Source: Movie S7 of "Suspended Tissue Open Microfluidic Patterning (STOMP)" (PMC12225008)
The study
The authors use a removable 3D-printed open channel to pipette different cell-gel mixtures into separate regions of one tissue suspended between two PDMS posts, one flexible and one rigid. One use is engineered heart tissue with a different middle region.

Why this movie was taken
It shows a control three-region tissue in fibrin, made of human iPSC-derived (WTC11) cardiomyocytes and HS27a human bone marrow stromal cells throughout. A small number of labelled HS5 stromal cells mark the regions: HS5-GFP was put in the two outer regions, HS5-mCherry in the middle region. Only the mCherry channel is shown (orange-red); cardiomyocytes, HS27a cells and GFP cells carry no label in this channel. In controls the regions differ only in the HS5 label. No electrical pacing is applied. Single panel, widefield epifluorescence, tissue in Tyrode's buffer after about 18 days of culture following device removal. Methods give 20 frames per second; no clock or scale bar is seen in the frames supplied. Which end is the flexible post is not stated.

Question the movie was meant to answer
Where is the mCherry signal along the tissue, and what, if any, movement does the tissue show without pacing?

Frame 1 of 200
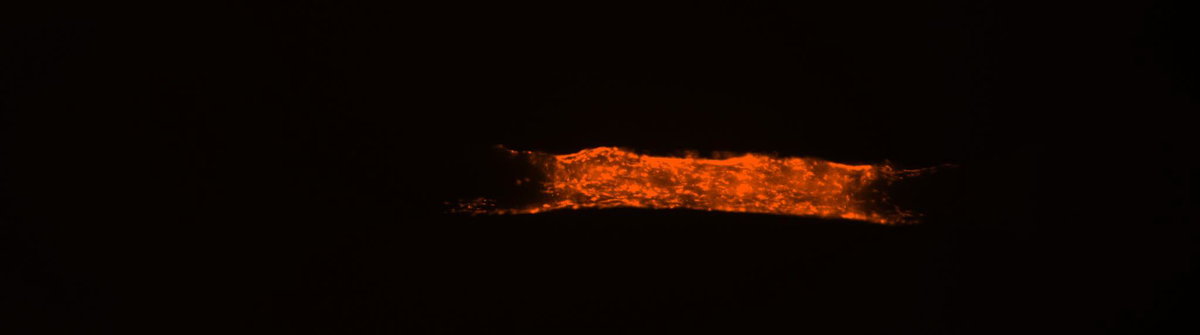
This engineered heart tissue is a fibrin-based strip suspended between a flexible and a rigid post, in which iPSC-derived cardiomyocytes provide the beat while HS27a stromal cells typically compact and remodel the gel. In such tissues, spontaneous depolarisation of immature cardiomyocytes can spread through gap junctions and trigger calcium release, so that sarcomeres shorten together and pull the flexible post inward. Without pacing, any beat must start within the tissue itself. The HS5-mCherry cells probably generate little of that force; they report where the middle region lies and should be carried passively by neighbouring muscle, so they serve as motion markers.

After about 18 days, the HS5-mCherry cells still densely occupy a long central band, and their signal falls off steeply toward both ends, where the tissue presumably continues, unlabelled here, to the posts. Sparse labelled cells extend past these borders, mainly as strands along the tissue margins; they may have migrated, or been placed or drawn there as the gel compacted. Many labelled cells and streaks lie along the post-to-post axis, most clearly near the margins in the close-up, as expected for stromal cells in a matrix under uniaxial tension. One frame cannot show whether the muscle is relaxed or shortened.

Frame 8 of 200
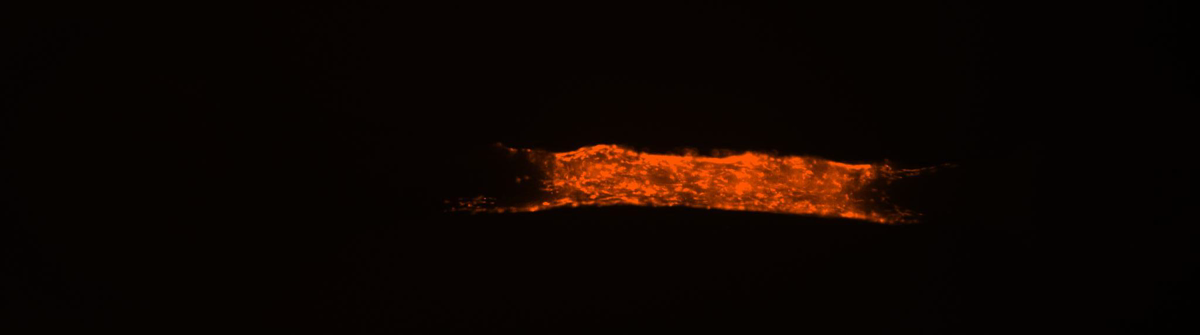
The tissue makes a quick sideways movement without pacing, probably an early and local contraction and not yet the full twitch. The HS5-mCherry cells hold still at first, then from about frame 5 they shift together toward the humped margin, fastest over the next two frames and slowing by frame 8, roughly 0.15 s at 20 frames per second. Displacement is largest in the half of the middle region near the hump, still clear in the sparse cells beyond that border, and smallest at the opposite end. This grading argues against a simple stage shift.

Cells within the band also slip slightly toward the humped end, while sparse cells beyond that border keep their place along the axis. The border zone there therefore shortens by about 1%, whereas the labelled band as a whole does not shorten. Probably cardiomyocytes at or beyond the humped border were activated first, pulling still-relaxed muscle toward them, with uneven tension across the strip turning part of the pull sideways. In the companion GFP-channel movie of what appears to be the same tissue, the outer muscle at this end likewise shortens as the strip bows. The marker cells are carried passively. A return to the starting position would support a beat; a disturbance of the bath or post remains possible.

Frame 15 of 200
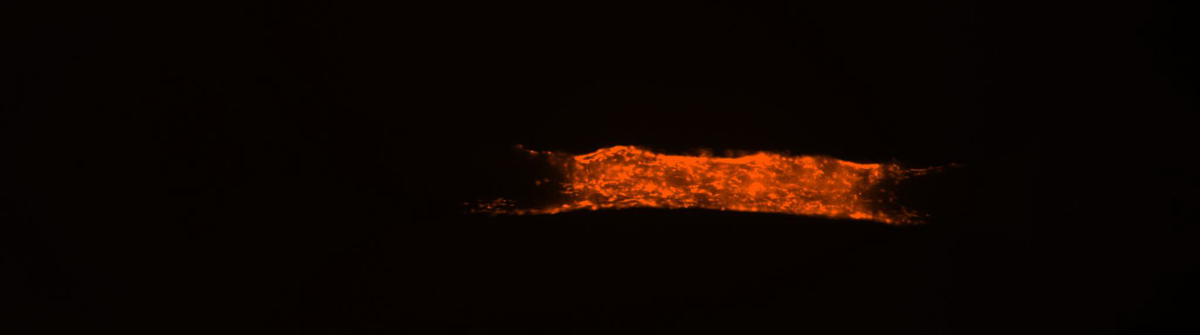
The tissue now shortens along its length, as in a spontaneous twitch: without pacing, cardiomyocytes somewhere in the strip probably depolarised and the spread of excitation recruited sarcomeres across it. From about frame 9 the HS5-mCherry cells at the humped end move toward the opposite post, fastest around frames 10–13, where they smear along the axis, and are nearly still by frames 14–15, about 0.25 s in all. Cells at the humped border reach half their travel slightly before those at the opposite border, by roughly 40 ms, so activation may sweep from the humped end.

Displacement is graded: cells at the humped end travel almost three times as far as those at the opposite end, and the labelled band shortens by roughly 4%, which a stage shift cannot explain. The humped end therefore probably faces the flexible post; in the companion GFP-channel movie of apparently the same tissue, the post at this end is pulled in while the other stays put. Cells at the other end also move outward, so the unlabelled muscle beyond them probably shortens toward the rigid post.

The sideways bow peaks near frame 10, as this shortening gathers speed, then fades. It therefore looks like a prelude about 0.2–0.3 s ahead of the main contraction. Relaxation has not yet been seen.

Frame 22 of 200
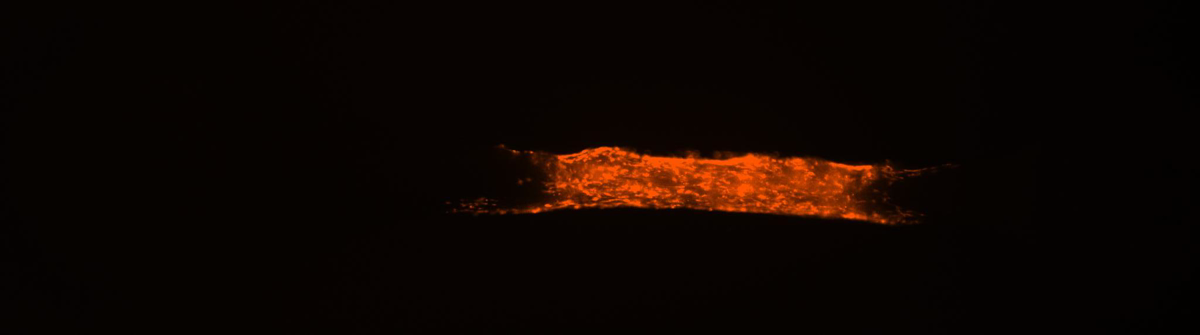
The tissue now relaxes and re-extends. Cardiomyocytes are probably clearing calcium through SERCA and the sodium-calcium exchanger, so crossbridges detach and the bent flexible post and stretched matrix recoil, pulling the strip back out. HS5-mCherry cells at the humped end reverse direction, moving fastest around frames 16–19 and slowing from frame 20, with under a tenth of their displacement left at frame 22. This takes about 0.35 s, longer than the roughly 0.25 s of shortening, with a decelerating tail typical of a cardiac twitch.

The recoil is graded like the shortening: cells at the humped end travel nearly three times as far as those at the opposite border, the sparse strands just beyond that border return by a little less again, and the labelled band lengthens by about 3%, recovering most of its earlier shortening. This strengthens the case that the humped end faces the flexible post and that this is one unpaced beat. The marker cells keep their arrangement, as expected for passive passengers. Whether beating is rhythmic needs a second twitch.

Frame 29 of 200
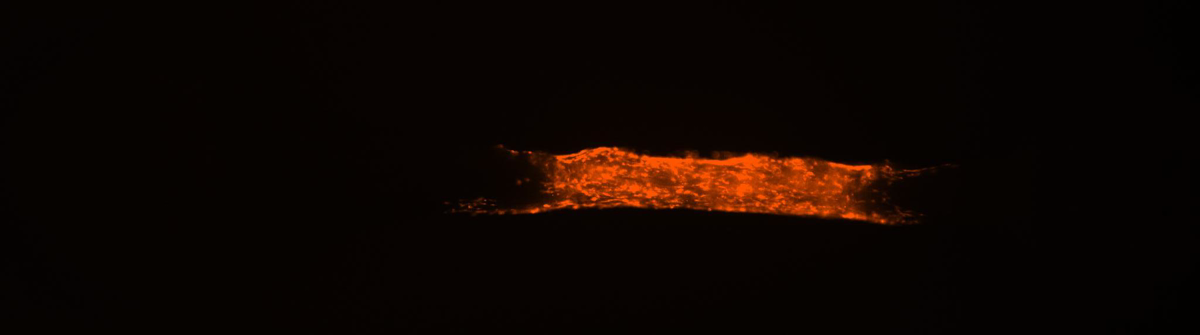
The tissue finishes relaxing and settles into a quiet, diastole-like interval. HS5-mCherry cells at the humped end creep outward a little further, mostly by frame 25, and are almost still by frames 27–29; those at the opposite border creep by about half as much. The residual extension is well under 1% of the labelled band's length, a small remainder of the earlier shortening. The slow tail of relaxation lasts about 0.15 s beyond frame 22.

That tail probably reflects the last crossbridges detaching as calcium falls, together with viscoelastic recoil of the matrix and flexible post; the marker cells' motion alone cannot separate these. Its larger size at the humped end again fits a compliant post there.

No new shortening starts, so the cardiomyocytes are probably near resting calcium, with any pacemaker-like cells still depolarising toward threshold. Whether the beat is rhythmic remains open.

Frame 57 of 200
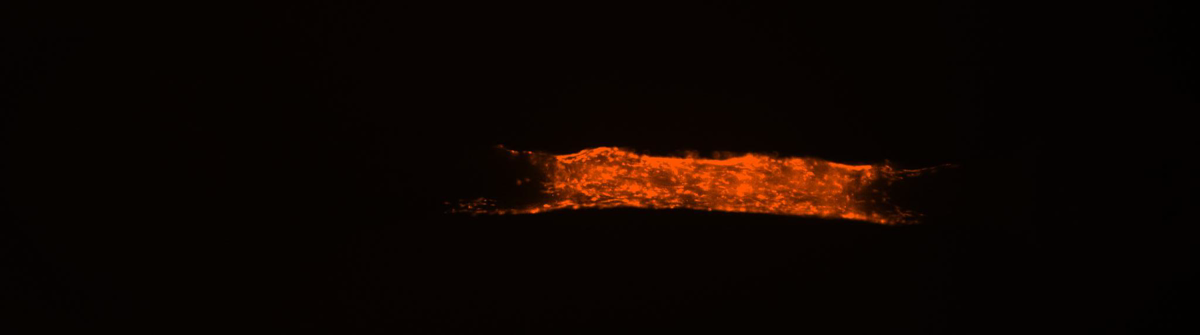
The tissue beats a second time without pacing, so cardiomyocytes somewhere in the strip are probably reaching threshold spontaneously and recruiting their neighbours through gap junctions. HS5-mCherry cells are nearly quiet at frame 34 and bowed toward the humped margin at frame 38. By frame 43 they have been pulled toward the opposite post, with the humped end travelling nearly three times as far as the other border and the labelled band roughly 4% shorter. About a third of that displacement remains at frame 48, and they are essentially back at rest by frames 52–57.

The bow returns just before shortening, which argues against a chance disturbance of the bath or post. It is probably an early part of the beat, with muscle near the humped border, which again shortens slightly during the bow, activated about 0.3 s before most of the strip.

The beats lie about 29 frames apart, near 1.45 s or 41 per minute, but one interval cannot establish regularity. The marker pattern returns unchanged, consistent with elastic recoil and passive stromal cells.

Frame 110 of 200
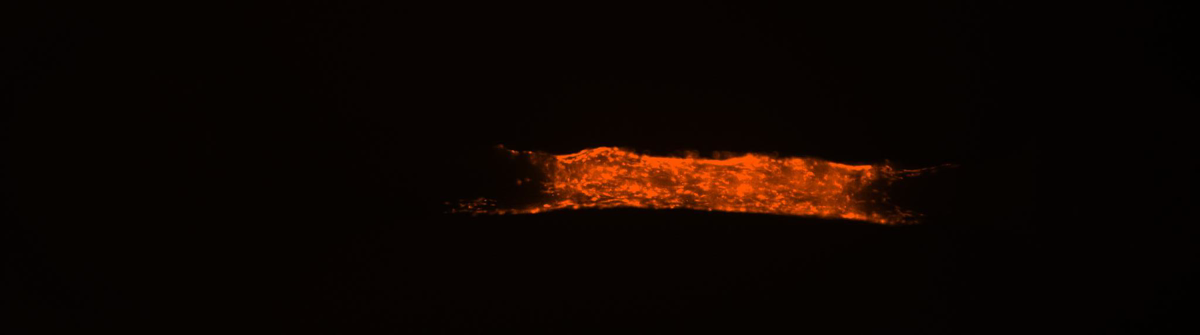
The tissue beats twice more without pacing, so spontaneous excitation is sustained, but its timing is not constant. In the first beat, HS5-mCherry cells start to bow toward the humped margin near frame 63, are pulled toward the opposite post to a peak near frame 72, and are largely recovered by about frame 80. In the second they bow from about frame 87, are strongly bowed at frame 93, peak in shortening near frame 98, and are almost at rest by frame 107.

The bow comes first both times, and the humped end travels nearly three times as far as the other border, shortening the labelled band by about 4%. Such a repeatable sequence suggests that excitation follows a similar route each time, perhaps from a pacemaker-like group of cardiomyocytes near the humped end.

Rapid shortening follows the previous beat by 1.45 s in the first case and only 1.27 s in the second. In that early beat the bow also comes early, yet the lag to main shortening grows from about 0.3 to 0.35 s. Muscle still recovering from the previous beat may have conducted more slowly; that is a guess, since no voltage is recorded.

The resting tissue at frame 110 matches frame 57: stromal cells keep their arrangement and region borders, with no sign of lasting contracture or slippage. Seconds are too short to judge migration.

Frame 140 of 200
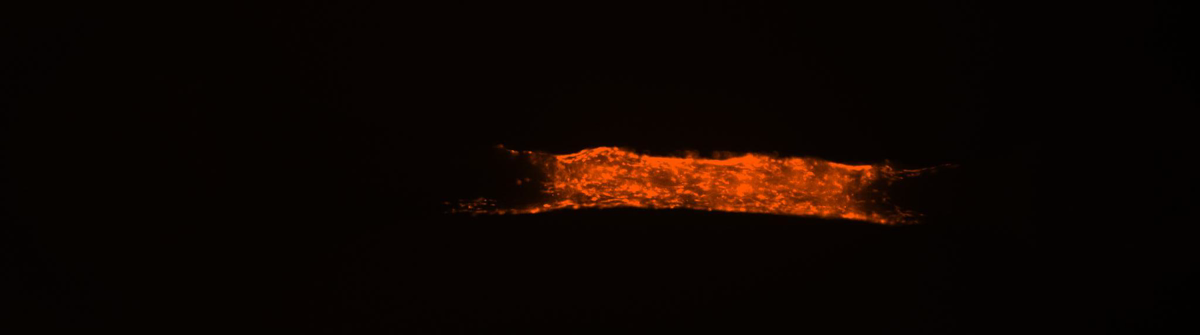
The tissue fires another unpaced beat and returns to the same resting state, so spontaneous pacemaking continues. HS5-mCherry cells are quiet at frames 110–115, bowed toward the humped margin at frame 120, well along toward the opposite post at frame 125, most displaced near 127, about half recovered at 130 and nearly at rest by 135–140.

Rapid shortening comes about 1.45 s after the previous one, back near the first two intervals after the one early beat. The bow again leads main shortening by about 0.3 s, its usual lag.

The humped end again moves nearly three times as far as the other border, shortening the labelled band by about 4%. It leads that border by roughly 40 ms in both shortening and relaxation, so at frame 130 it has recovered proportionately more. Activation sweeping from the humped end would produce the same lag in both phases, though uneven mechanical load could contribute. Cells beyond the opposite border move slightly less than the border itself, fitting muscle that shortens against a rigid anchor.

Cell arrangement and region borders are unchanged at rest.

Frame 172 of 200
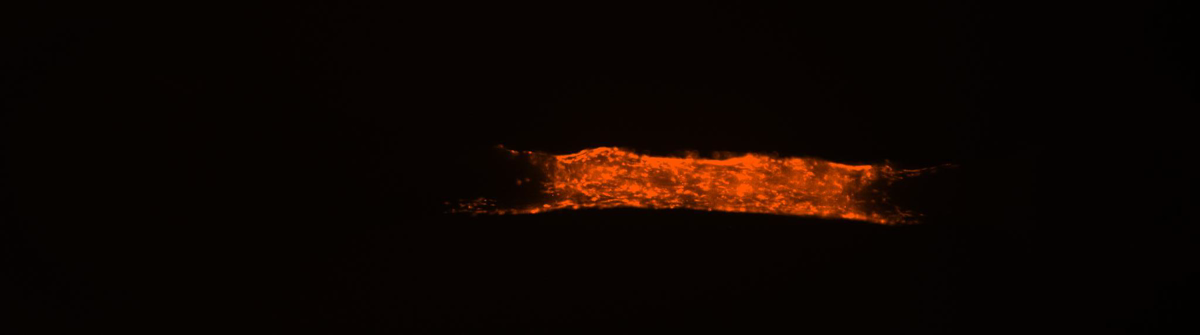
The tissue completes another unpaced beat and returns to the same resting state, so the size of its force cycle has not visibly changed. HS5-mCherry cells are quiet through frame 145, bowed toward the humped margin at frame 151, strongly displaced toward the opposite post at 156 and 161, and essentially at rest by 167–172.

Rapid shortening falls about 32 frames after the last, near 1.6 s, against 1.45 s before. The bow is late by a similar amount while its lead over shortening stays near 0.27 s, so the delay probably arose where the beat starts, not in its spread. Varying diastolic depolarisation in immature pacemaker-like cells could cause it.

The humped end is displaced similarly at 156, while shortening, and at 161, while relaxing, but the opposite border has moved further by 161. The humped end therefore runs slightly ahead in both phases, by about 40 ms. Conduction delay or differing mechanical load could produce this, and unlabelled muscle hides which.

Resting cell arrangement and region borders match frame 140, with no sign of contracture, slippage or failing relaxation.

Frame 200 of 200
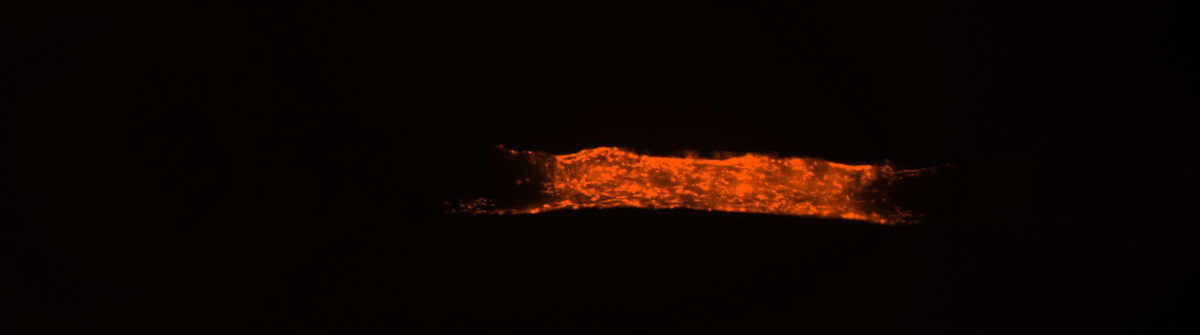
The tissue fires one more unpaced twitch, and this one comes early and spreads differently, so a second site probably helped start it. HS5-mCherry cells are almost quiet at frame 177, only just beginning to bow toward the humped margin, yet by 179–180 the whole labelled band is already moving toward the opposite post. They are smeared along the axis in mid-shortening at 181, peak near 184, are mostly recovered by 191 and at rest by 195–200.

The bow leads main shortening by only about 0.2 s and is still building during it. At 181 the opposite border is near its full displacement while the humped end has further to travel; that border now leads by about 35 ms in shortening and also relaxes first, the reverse of the preceding beats. Cardiomyocytes nearer the rigid post therefore probably fired before excitation arrived from the humped end. Changed conduction could also contribute, and no voltage is recorded.

Rapid shortening follows the previous beat by about 1.27 s after the long 1.6 s interval, so pacemaking is sustained but irregular. The labelled band again shortens by about 4% at its peak, so force cycles remain similar in size despite the changed order.

The HS5-mCherry cells keep their central band, carried passively. The movie cannot show whether this region's own cardiomyocytes start the beat.

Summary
This heart tissue contracts repeatedly without pacing. Cardiomyocytes probably generate the excitation and force, while HS5-mCherry stromal cells are carried passively and reveal the motion. In each cycle the strip bows sideways as muscle at the humped border shortens slightly. The rest then shortens along the post axis, and the flexible post and matrix probably help re-extend it.

In the first twitch, cells at the humped end are pulled inward during frames 9–15 and mostly recoil by frame 22, with a slow tail to about frame 29. In every beat the labelled band shortens by about 4%.

Seven beats occur, with rapid shortening near frames 11, 40, 69, 94, 123, 155 and 180. The mean interval is 1.4 s (about 42 per minute), but intervals range from 1.27 to 1.6 s, so beating is sustained but somewhat irregular. The mean rate lies within the 40–70 per minute reported for fibrin heart tissues made from human embryonic stem cells (PMC3197640). Frames 57, 140 and 200 show the same resting state, so there is no visible slippage or contracture.

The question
The movie answers clearly where the signal is: HS5-mCherry cells densely fill a long central band, falling off steeply at both borders, with sparse strands beyond them, mainly along the margins (frames 1 and 200). It also answers clearly that the tissue moves without pacing, in seven spontaneous twitches (frame 1 versus 15, and the kymograph).

It answers only partly how the tissue moves. The humped end travels nearly three times as far as the opposite border, so it probably faces the flexible post. No post is visible here, but the companion GFP-channel movie of apparently the same tissue supports this: the post at that end moves inward with each beat and the other stays almost still. The beat's origin and absolute force remain unknown, and one tissue cannot establish patterning reproducibility.

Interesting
First, the sideways bow starts about 0.27–0.35 s before rapid shortening in six beats, and muscle at the humped border shortens with it. In another heart tissue, excitation crossed all 8 mm in about 50 ms (PMC8828044), so ordinary conduction is an unlikely cause. In the GFP-channel movie the outer muscle at this end shortens with the same bow, but before the main twitch in some beats and up to about 0.5 s after it in others. The flexible-post region is therefore probably only loosely coupled to the rest, or has its own pacemaker. I am confident about the timing, less about the cause. Voltage or calcium imaging and point pacing from each end would test this.

Second, the last beat reverses its order. In six beats the humped border leads the opposite border by about 40 ms; in the seventh the opposite border leads by about 35 ms, the beat is early, and the bow leads rapid shortening by only 0.2 s. A second initiation site toward the rigid post is the likeliest reading. The reversal is clear, but it occurs once. In culture, myofibroblasts coupled to cardiomyocytes can slow conduction and precipitate ectopic beats (PMC5081362); whether these stromal cells do so is untested. Varying stromal content during optical mapping would help.

Third, the rhythm and its conduction may be linked. When the fourth bow came early, the lag to main shortening grew from 0.3 to 0.35 s, as if muscle had not fully recovered, while the longest interval kept its usual lag. Seven beats are too few to define a rule. Minutes-long recordings with premature point stimuli would test recovery, and ivabradine, which lowers spontaneous rate in human heart tissues (PMC8828044), would test the pacemaker current's part.

